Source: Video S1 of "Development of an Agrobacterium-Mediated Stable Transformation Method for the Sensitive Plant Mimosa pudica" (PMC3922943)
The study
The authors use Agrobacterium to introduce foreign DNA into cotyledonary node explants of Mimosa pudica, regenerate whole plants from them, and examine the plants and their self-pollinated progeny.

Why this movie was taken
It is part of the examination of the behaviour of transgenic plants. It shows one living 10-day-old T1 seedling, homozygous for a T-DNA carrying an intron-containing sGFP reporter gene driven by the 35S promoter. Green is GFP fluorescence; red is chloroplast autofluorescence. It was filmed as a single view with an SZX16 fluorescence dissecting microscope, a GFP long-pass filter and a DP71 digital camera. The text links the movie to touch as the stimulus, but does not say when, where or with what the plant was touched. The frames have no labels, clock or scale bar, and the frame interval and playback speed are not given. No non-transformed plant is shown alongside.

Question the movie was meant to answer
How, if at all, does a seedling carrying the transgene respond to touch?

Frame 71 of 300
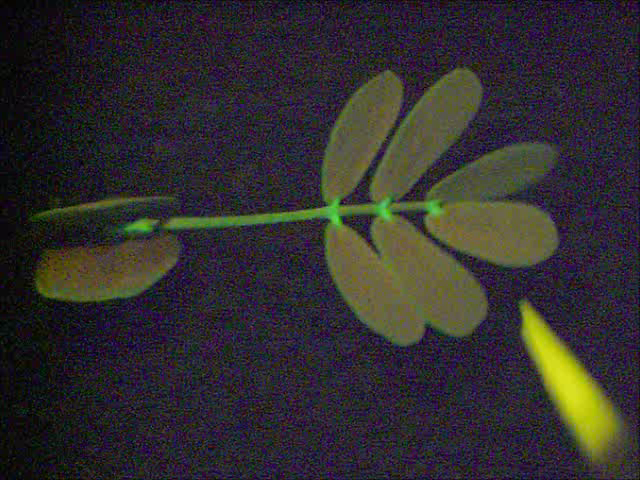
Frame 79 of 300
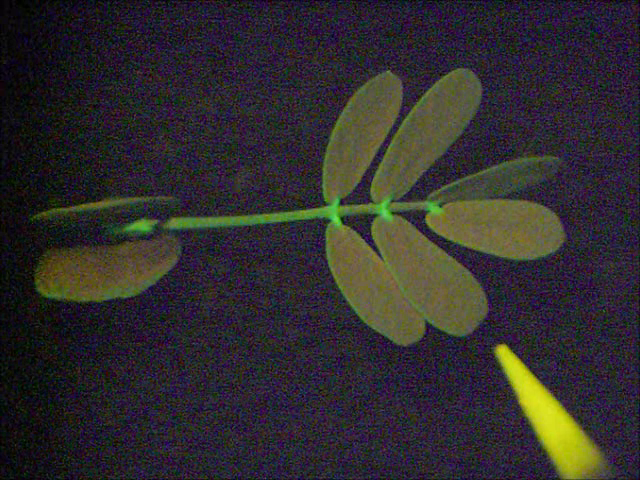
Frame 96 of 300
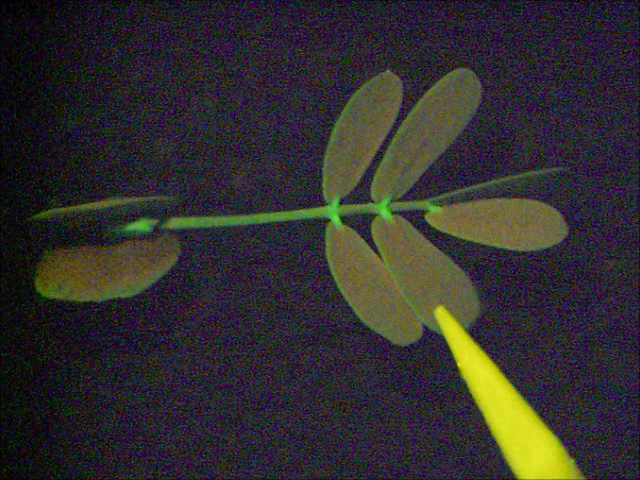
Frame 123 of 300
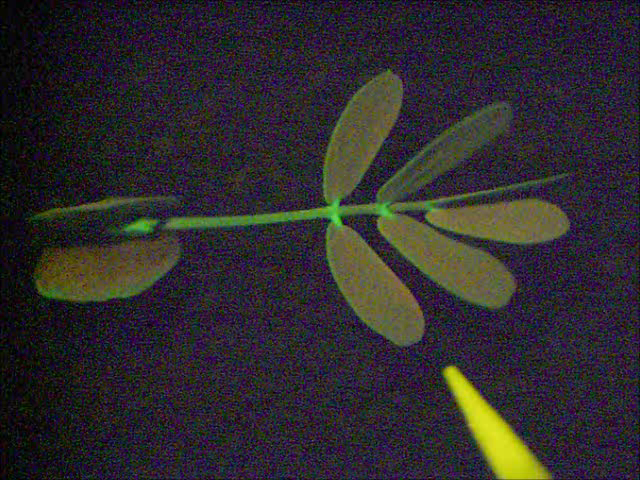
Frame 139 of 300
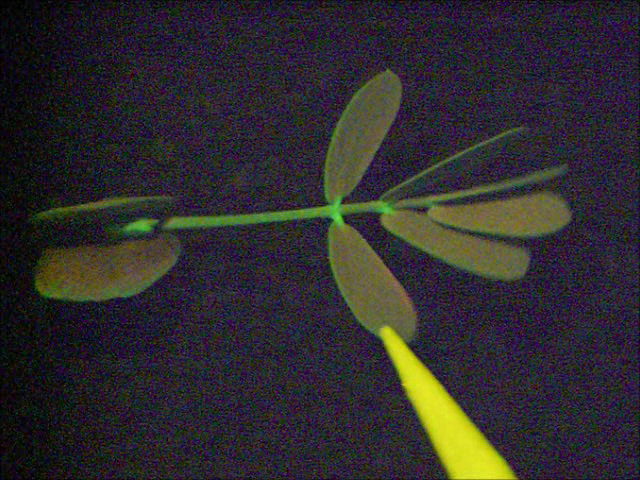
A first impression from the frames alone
Folding is confined to the touched pair and does not spread along the rachis. Seen: the terminal pair folds after its touch, but the middle pair keeps its angle until it is touched (about 86). The basal pair stays open through the middle touch and a whole-leaf jolt (about 111-120) until its own touch (about 134-137). The untouched partner folds each time. Known: in mature leaves a touch can fold successive pairs along a pinna. Inference: excitation seems to cross between partner pulvini but not to the next pair. This could mean a weak stimulus, poor conduction in a first seedling leaf, a next touch made before the signal arrived, or direct strain of both partner pulvini.

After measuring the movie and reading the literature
Each poke folds one leaflet pair only
In one young sensitive-plant seedling, pressing a leaflet folded it and its untouched opposite partner (3 of 3 presses), while the next pair stayed open until pressed itself (2 of 2), but the waits were too short to rule out a slow spreading signal.

What the movie cannot test comes first. Every leaflet pair was pressed within about 40 frames of the previous fold, the frame rate and force are unknown, and there is no electrical record, held rachis, older leaf or untransformed plant. Whether excitation fails to travel along the rachis is therefore undecided.

What is seen is clear. In one seedling leaf, an operator presses the lower leaflet of the terminal, middle and basal pairs in turn. The untouched opposite leaflet folds in 3 of 3 presses. The next pair stays open until its own press in 2 of 2 steps. After the terminal press the terminal partner swings at 1.14°/frame while the middle leaflet sits at 43.75±0.26° against 43.73±0.08° at rest; after the middle press its partner swings at 0.64°/frame while the basal leaflet's distal margin has a slope of 0.000±0.009°/frame. Neighbours are not perfectly still: drifts of up to 0.04°/frame occur, mostly opening, one closing by about half a degree.

Folding does not begin at contact. It begins 15-24 frames later, at or up to about 5 frames before the moment the deformed leaf springs back. The whole-leaf jolt the first reader described is this spring-back. In press 1 all three nodes shift by about 9 pixels and recover, yet only the terminal pair folds, so gross displacement is not sufficient. Press 2 is less clean, because the rachis also bends by a few degrees at the pressed node. Partner folding may thus be excitation crossing the node or direct local strain; in the terminal pair the two leaflets start within about 2-4 frames, leaving no delay to tell them apart.

Two observations keep a slow wave alive: fold onsets are almost evenly spaced (about 41 and 43 frames), and the tool is nearly still when the leaf escapes it. I give this about 20%. The favoured reading, about 60%, is an ordinary local touch response.

The source paper, all of whose figures and supplementary images I opened, uses the movie only to show that transgenic plants still move. The nearest paper, PMC11516152, reports that poked leaflets at first fold only where stimulated, with a cascade after repeated pokes; PMC9663552 shows the opposite, a touch-evoked action potential with sequential folding. What is left as new is small: paired folding, 3 of 3, without visible spread, 2 of 2, in one seedling leaf. A single calibrated press followed by a long wait would settle it.

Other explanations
Spatial alternatives to the best explanation:
1. Slow basipetal wave that the operator happened to follow (about 20%). For: onsets are nearly evenly spaced (about 41 and 43 frames); onset may precede spring-back by up to about 5 frames while the tool tip is nearly still, so folding may free the leaflet rather than follow its release; a published poke cascade took about 9 s along a pinna. Against: each onset falls inside that pair's own press, and no pair was seen to start unpressed. But every pair was pressed, so this cannot be excluded.
2. Reduced conduction specific to the first seedling leaf (about 12%). For: young leaf. Against: no older leaf for comparison, and local responses also occur in the published poke study.
3. Transgene effect (under 3%). Against: all T0 (n=70) and T1 (n=10) plants responded to touch, though spread was not scored. No untransformed plant is filmed.
4. Tracking, focus or duplicate-frame artefact (under 2%). Against: the same measure catches 3 of 3 folds.
Within-pair mechanism, a separate question left open: crossing excitation or direct strain of both pulvini (roughly even). For strain: partner and touched leaflet start within about 2-4 frames in the terminal pair, with no measurable crossing delay, and the rachis bends by 2-5° at M during press 2. Against strain: press 1 gave equal node shifts and little bend at M. Bend or twist at T and B nodes is unmeasured.

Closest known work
Nearest: PMC11516152 (opened in passages). Poking M. pudica leaflets first folds only the directly stimulated ones; a one-directional cascade follows after 3-6 pokes; air pulses never propagate. Same: local, non-spreading folding to a non-wounding stimulus. Differs: many-leaflet pinnae, and the passages read do not report an untouched opposite partner folding each time; after wounding it suggests independent signalling on the two sides of a pinna. Left as new: partner folding in 3 of 3 presses without visible spread in 2 of 2 steps, in a seedling's first leaf, n = 1 plant.
PMC9663552 (opened in passages): touch gives calcium and action potential along the rachilla with sequential folding; opposite outcome, different stimulus site.
PMC7284940 (opened in passages): non-wounding action potentials do not pass primary or secondary pulvini; a related limit, not between pairs on one rachis.
PMC5377328 (opened in passages): pulvinus bending; nothing on spread in the passages returned.
PMC3922943 (source, opened): no spatial analysis.
PMC10198565 and PMC10283940 (not opened, search openings only): cooling response stops at branch-stem interface; after chloroform folioles close pair by pair.

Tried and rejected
Centroid node tracking jittered between the two pulvini of a node and failed late in the movie; replaced by template matching. One run failed on memory. Brightness as an onset marker was rejected because all pairs dim when the leaf tilts. My first statement that onset coincides with spring-back within 2 frames was weakened: fit windows move it up to about 5 frames earlier. My claim that pushes load neighbouring nodes equally holds for press 1 only; press 2 also bends the rachis at M. Press 3 cannot test spread, since T and M were already folded and no more basal pair exists. The rachis touch at about 181-197 is uninformative for the same reason. Searches for seedling-specific failure of spread or partner-only folding found nothing closer.

